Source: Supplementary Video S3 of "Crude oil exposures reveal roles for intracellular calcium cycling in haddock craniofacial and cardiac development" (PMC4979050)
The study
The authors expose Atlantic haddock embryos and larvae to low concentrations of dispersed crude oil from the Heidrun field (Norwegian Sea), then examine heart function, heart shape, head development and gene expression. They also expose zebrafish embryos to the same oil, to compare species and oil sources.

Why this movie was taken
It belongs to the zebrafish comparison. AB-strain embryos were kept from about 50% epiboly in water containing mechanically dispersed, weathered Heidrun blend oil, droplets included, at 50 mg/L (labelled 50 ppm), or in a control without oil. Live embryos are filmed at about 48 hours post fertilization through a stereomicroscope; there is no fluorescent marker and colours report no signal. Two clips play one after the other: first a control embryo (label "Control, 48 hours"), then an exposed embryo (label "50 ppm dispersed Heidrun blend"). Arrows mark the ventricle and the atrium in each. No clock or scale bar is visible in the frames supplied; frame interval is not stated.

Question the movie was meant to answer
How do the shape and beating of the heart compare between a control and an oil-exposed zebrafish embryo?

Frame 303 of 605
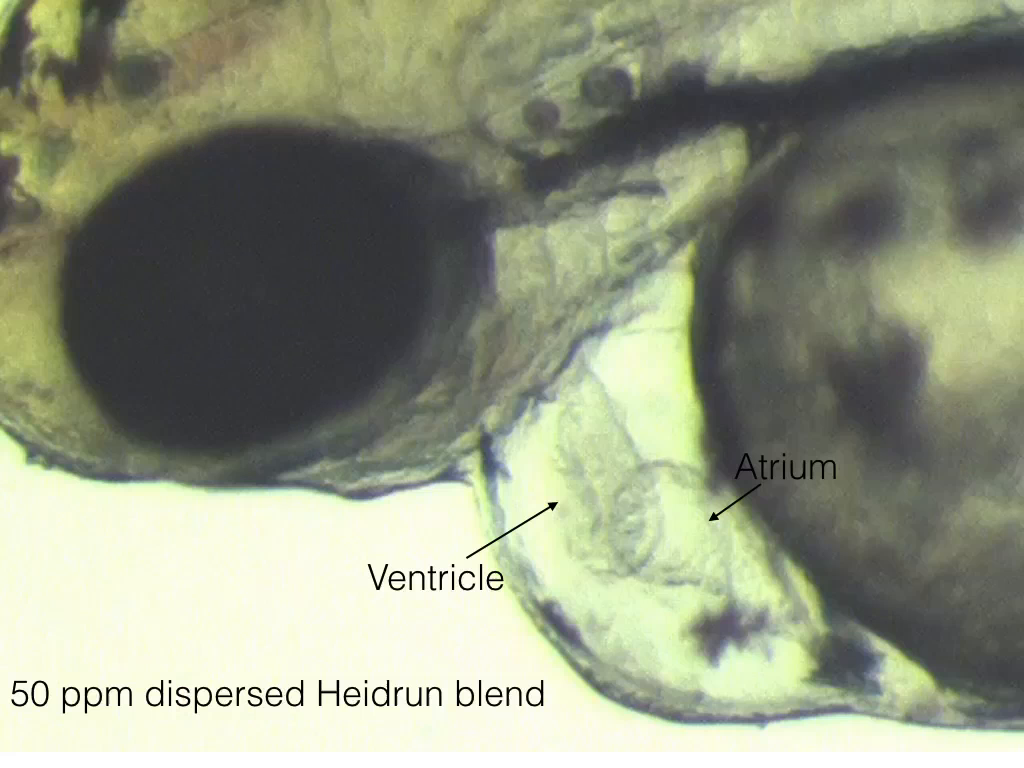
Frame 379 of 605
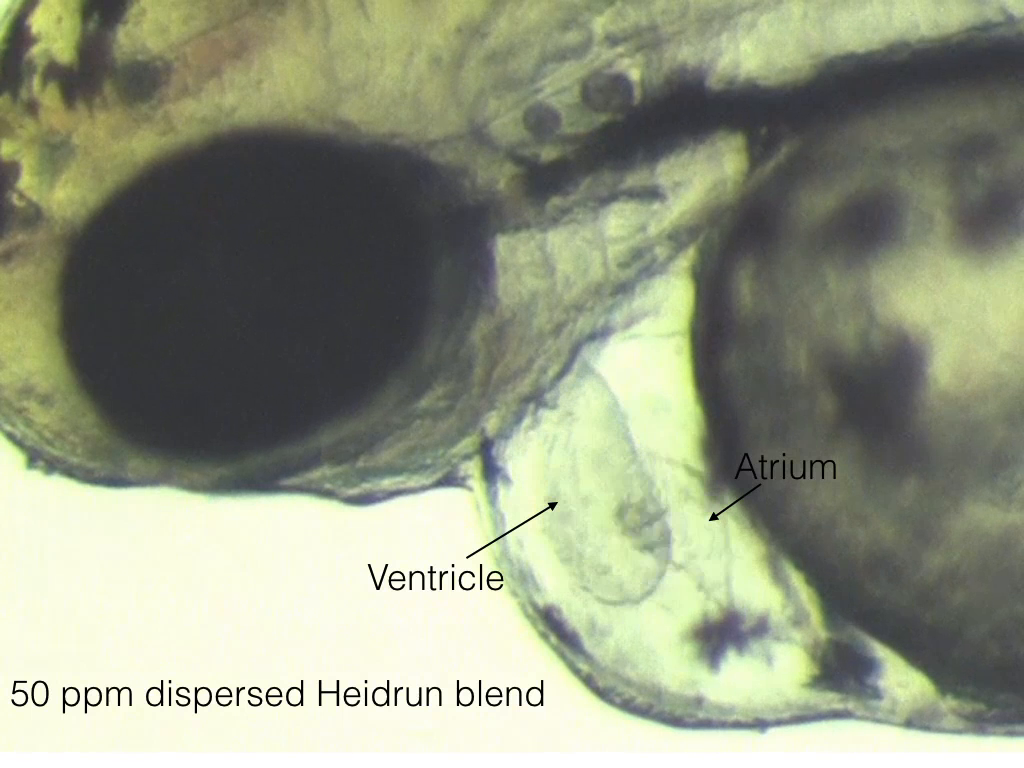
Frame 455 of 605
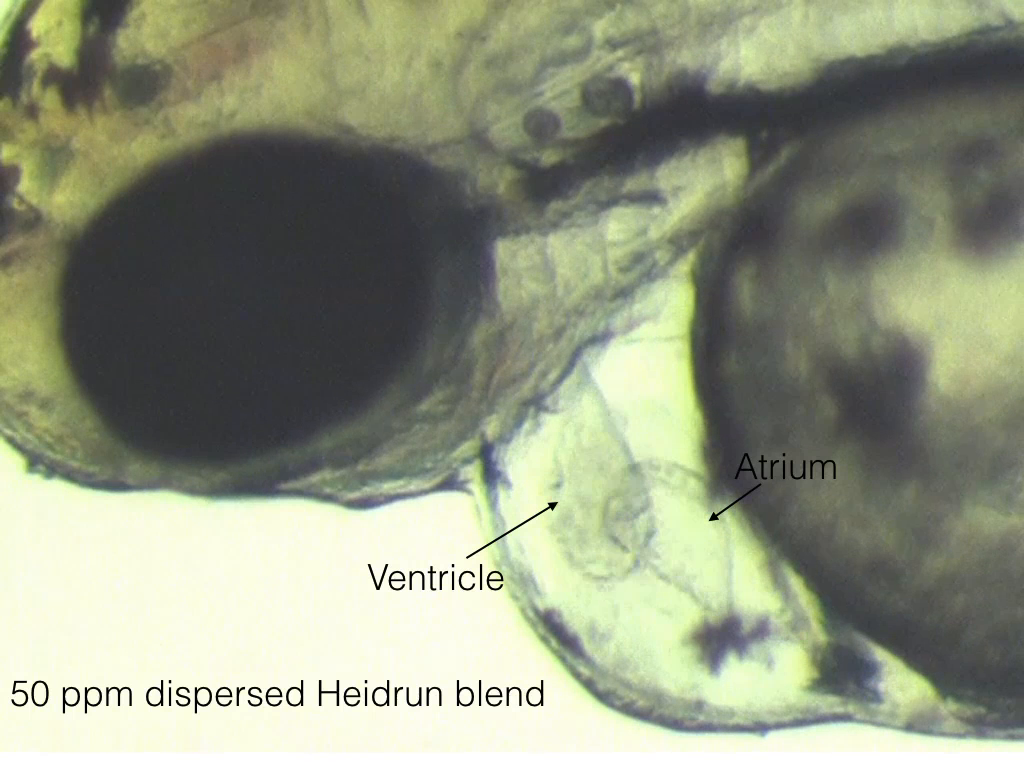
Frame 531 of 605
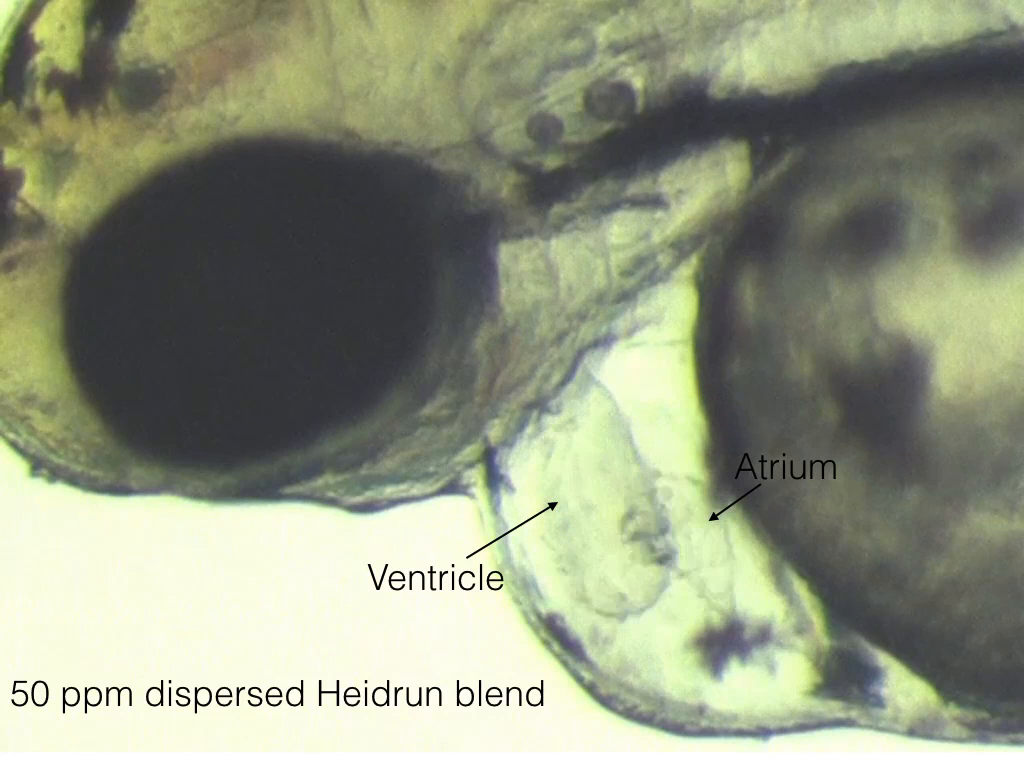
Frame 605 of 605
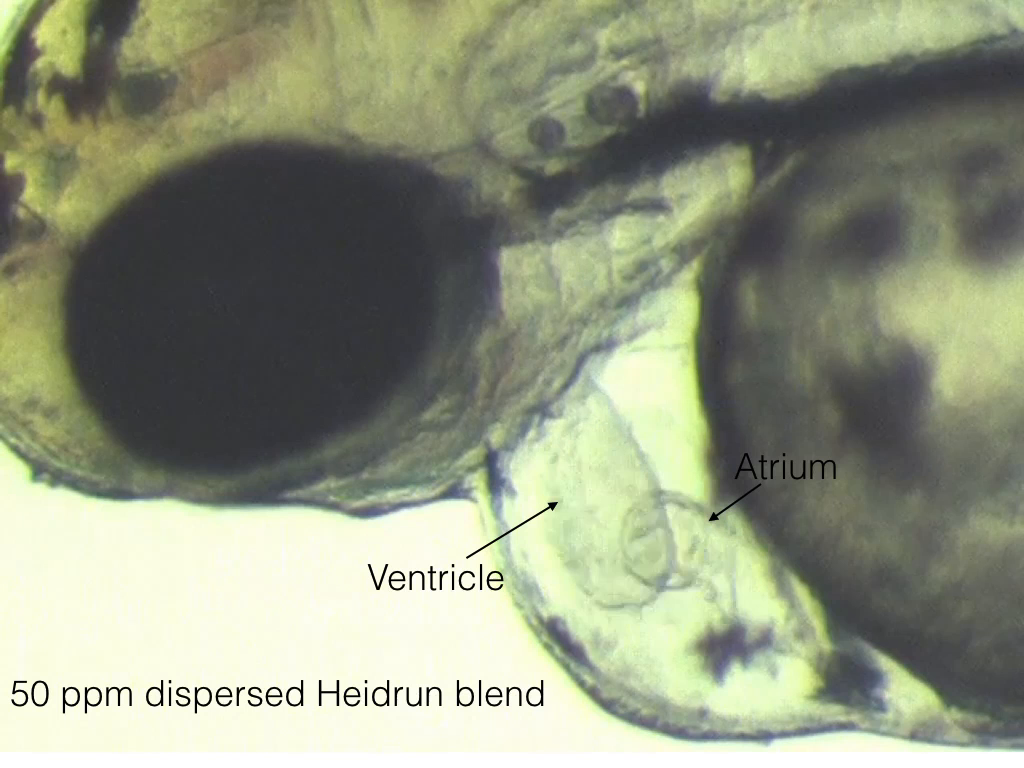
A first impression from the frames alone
Regularly cycling heart with almost no visible blood cells. Seen: the control chambers gain and lose a reddish-brown blood tint on every beat (frames 18, 87, 121, 173), while the exposed chambers stay clear in every supplied phase, whether the ventricle is broad (379, 415, 531) or the atrium is wide (303, 466, 501). Rhythm and atrium-to-ventricle order persist. Established: early zebrafish can pump plasma without red cells, and weak venous return leaves cells pooled on the yolk. Inference: red cells are too few, or never reach the atrium. These are different oil effects, one on blood formation and one on circulation, and a rhythm-only assay would miss both.

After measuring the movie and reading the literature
Oil-exposed zebrafish heart beats with almost no blood
In one filmed oil-exposed zebrafish embryo the heart keeps beating but shows none of the strong red colour change seen on all 35 beats of the one control heart, while a red patch in its head, which the paper's own figure marks as a bleed, suggests that it did make red blood.

The tests that would settle the cause (haemoglobin staining, cell counts, film of yolk veins and tail, more siblings) cannot be run on this movie; it holds one exposed and one control embryo.

By 48 hours a zebrafish heart normally drives visible red cells from atrium to ventricle. The control clip shows this: a strong red/green swing occurs on 35 of 35 beats in each chamber. In the exposed heart it occurs on 0 of 33, and the ranges do not overlap, although its chambers still pulse in brightness. Its beat-locked colour signal is within noise in both chambers. Added artificial tint is recovered once it is about 10-20% of a typical control signal, and the chambers are almost unsaturated, so lighting is an unlikely cause. The same clip registers a red patch in the head. Small signals go against complete absence: weak colour change where the chambers overlap, one exposed atrial beat near 0.02, and a tan patch at the end. 'Almost no' blood is therefore seen; 'none' is not.

The heart beats about every 9.0 file frames against 8.4, atrium then ventricle. Alternation is not supported, but steadiness was only moderately tested.

The first reader offered two causes: too few red cells, or cells that never reach the atrium. Supplementary Fig. S13B appears to show the same embryo and marks the head patch as intracranial haemorrhage. By inference some blood was made and reached the head, so complete failure of blood formation is unlikely. Loss by bleeding with poor return through a weak, oedematous heart is my preferred, untested account (about 60%). Reduced production or red-cell death stays open (about 28%): no yolk pool is seen, and only about 13% of exposed embryos bleed.

The paper reports haemorrhage, oedema, poor looping and reduced contractility. Its figure displays a pink control heart beside a colourless exposed one, but no passage found remarks on it. The other movies are haddock and cannot test the point.

The biology is largely known. Macondo oil reduces haemoglobin-stained cells, slows flow and causes brain haemorrhage in zebrafish, and those authors already listed blood formation, vessels and heart function as alternatives. Their stained blood still filled the heart at 3 days, which is the one difference left. Beta-lapachone gives an unlooped heart with few or no red cells through red-cell death. Staining exposed siblings with and without head bleeding would decide: clear hearts and low total staining without bleeding would mean a blood-cell deficit; normal but displaced staining would mean circulation.

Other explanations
1. Too few red cells made, or cells destroyed: about 28%. For: no visible yolk pool; Macondo oil reduced haemoglobin-stained cells, with reduced blood formation raised as one possible cause; beta-lapachone at 52 hpf gives a linear heart, low fractional shortening, oedema and few or no circulating red cells through red-cell death. Against: the head patch shows some haemoglobin-coloured blood. Untested: no globin, gata1 or cell counts.
2. Brighter background, overexposure or thinner light path hides the tint: about 5%. For: exposed pericardium is brighter and 22.6% of green pixels in one empty-fluid box are saturated. Against: chambers are almost unsaturated, injected tint is recovered, and the head patch registers as red.
3. Individual variation or late onset of circulation, unrelated to oil: about 7%. For: n = 1 v 1; no clear-hearted controls could be counted. Against: well pigmented, with a haemorrhage, at 48 hpf.
4. Flow blocked at the heart inlet is a subtype of the preferred account and cannot be separated here.

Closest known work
Nearest: PMC3364156 (opened), Macondo oil in zebrafish. Same: fewer haemoglobin-stained blood cells, slower flow (2.68-fold longer transit), cardiac oedema, brain haemorrhage in 28%; reduced blood formation is named as a possibility. Differs: stained at 3 dpf; staining persisted in the cardinal vein and heart and stopped at the heart or outflow. What is left as new is only one Heidrun-oil embryo whose chambers are nearly colourless at 48 hpf.
PMC3197495 (abstract passages opened): beta-lapachone, 52 hpf; linear heart, low fractional shortening, oedema, few or no circulating erythrocytes. Different chemical; red-cell death shown.
PMC6387164 (passages opened): dioxin review; cardiac change precedes reduced peripheral flow by one day.
PMC4414579 (not opened): dispersed oil in haddock.
The source's refs 21 and 22, zebrafish with other oils, were not opened and may contain the same picture.

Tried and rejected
Overexposure as the cause: chambers almost unsaturated and added tint recovered. First colour maps were swamped by label pixels and replaced with smoothed log-ratio maps. Reddening off the beat frequency was searched for and rarely found. Moving red cells on the exposed yolk were looked for and not seen; weak test, dark yolk. Two-beat alternation of the exposed ventricle: no better than a one-beat fit. Haddock movies as controls: uninformative. Literature searches on oil and anaemia or erythropoiesis gave no closer oil paper than PMC3364156.

